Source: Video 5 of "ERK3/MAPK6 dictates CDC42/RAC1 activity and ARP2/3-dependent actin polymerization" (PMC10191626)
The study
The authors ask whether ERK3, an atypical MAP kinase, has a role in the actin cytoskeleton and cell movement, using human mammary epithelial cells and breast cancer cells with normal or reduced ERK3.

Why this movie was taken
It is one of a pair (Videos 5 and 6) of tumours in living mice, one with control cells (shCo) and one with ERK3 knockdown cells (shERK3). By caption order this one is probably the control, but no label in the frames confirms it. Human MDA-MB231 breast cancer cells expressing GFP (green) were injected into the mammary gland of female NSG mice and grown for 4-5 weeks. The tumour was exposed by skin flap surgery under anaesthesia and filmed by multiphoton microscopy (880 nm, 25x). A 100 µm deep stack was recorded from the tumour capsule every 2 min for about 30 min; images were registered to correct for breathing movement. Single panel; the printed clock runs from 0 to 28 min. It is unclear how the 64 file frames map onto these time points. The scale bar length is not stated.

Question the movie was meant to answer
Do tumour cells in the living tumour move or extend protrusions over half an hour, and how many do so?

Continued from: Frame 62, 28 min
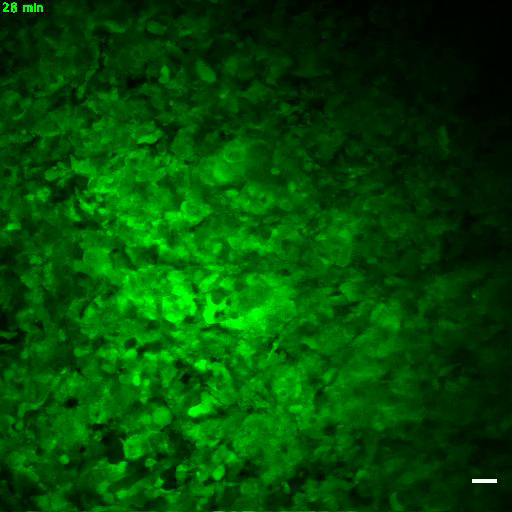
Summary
This xenograft behaves as packed, cohesive tissue: GFP-labelled human tumour cells are wedged among one another and unlabelled spaces, and crowding and adhesion probably restrain them. Throughout, the bright end-to-end pair and the dark holes below the brightest cluster keep their places, apart from a slow common drift of the whole tissue by about a sixth of the scale bar. Breathing also slips full-width strips of tissue sideways for a time point or two, by less than a tenth of the scale bar.

The other changes mostly accumulate rather than reverse. The left part of the brightest cluster loses over 40% of its signal while tissue near the lower margin gains about a third and the far margin does not change, so bleaching alone cannot explain it. The slender cell is clear to 8 min and fades in place to almost nothing by 28. The small round cell persists to 28 min but dims late. Rounded cells sharpen toward the lower margin, the wedge-shaped cell becomes oval and compact bodies become a curved band. The viewed layer has probably drifted or tilted in depth, although individual cells may also have moved.

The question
The movie answers partly. Among cells that could be followed I saw no clear migration and no protrusion whose tip steadily advanced beyond doubt, so my count of confident events is zero. That is not a measured motile fraction: borders overlap, and little more than half of the bright and dark spots present at the start could be followed to 28 min. In other MDA-MB-231 tumours in mice, fast cells moved 22-250 µm per hour and slow ones 2-15 (PMC4227649). Over 28 min that is roughly 10-117 µm or 1-7 µm, so slow movement could be hidden here.

The best candidates are the rounded body that fills part of a dark space near the lower margin from 4 min on, its edge shifting by about half the scale bar over some 20 min; the curved band up and to the left of the cluster, shifting along its length from about 14 min on; the upper-left strand, which becomes continuous at 12 to 16 min but by joining bodies already present; and the wedge-shaped cell losing a corner after 14 min. Each could be real activity or a cell cut at a new depth. One tumour, probably the control, cannot show an ERK3 effect; the paired movie drifts less, which would also have to be allowed for in a comparison.

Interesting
Dark holes below the cluster keep their positions to 28 min while cells around them change appearance. If the view drifted in depth, they may be columns, such as vessels running inward. Confidence is low to moderate; intravenous fluorescent dextran and the full stack would test this.

The large body above the cluster contains a small ring, seen as a curved line to 14 min and as a nearly closed ring from 16 to 28. It could be a vacuole, an overlapping cell or one cell inside another. Confidence in the ring is moderate to high, but low in any cell-in-cell reading; membrane and nuclear labels with optical sections would separate them.

One bright cell or cell group surrounds several rounded dark spaces, distinct by 10 to 14 min and still present at 28. The spaces could be vacuoles or unlabelled host cells, perhaps macrophages in contact with tumour cells. Confidence in the identity is low; a macrophage reporter mouse, or F4/80 staining of the same region with a membrane marker, would test this.

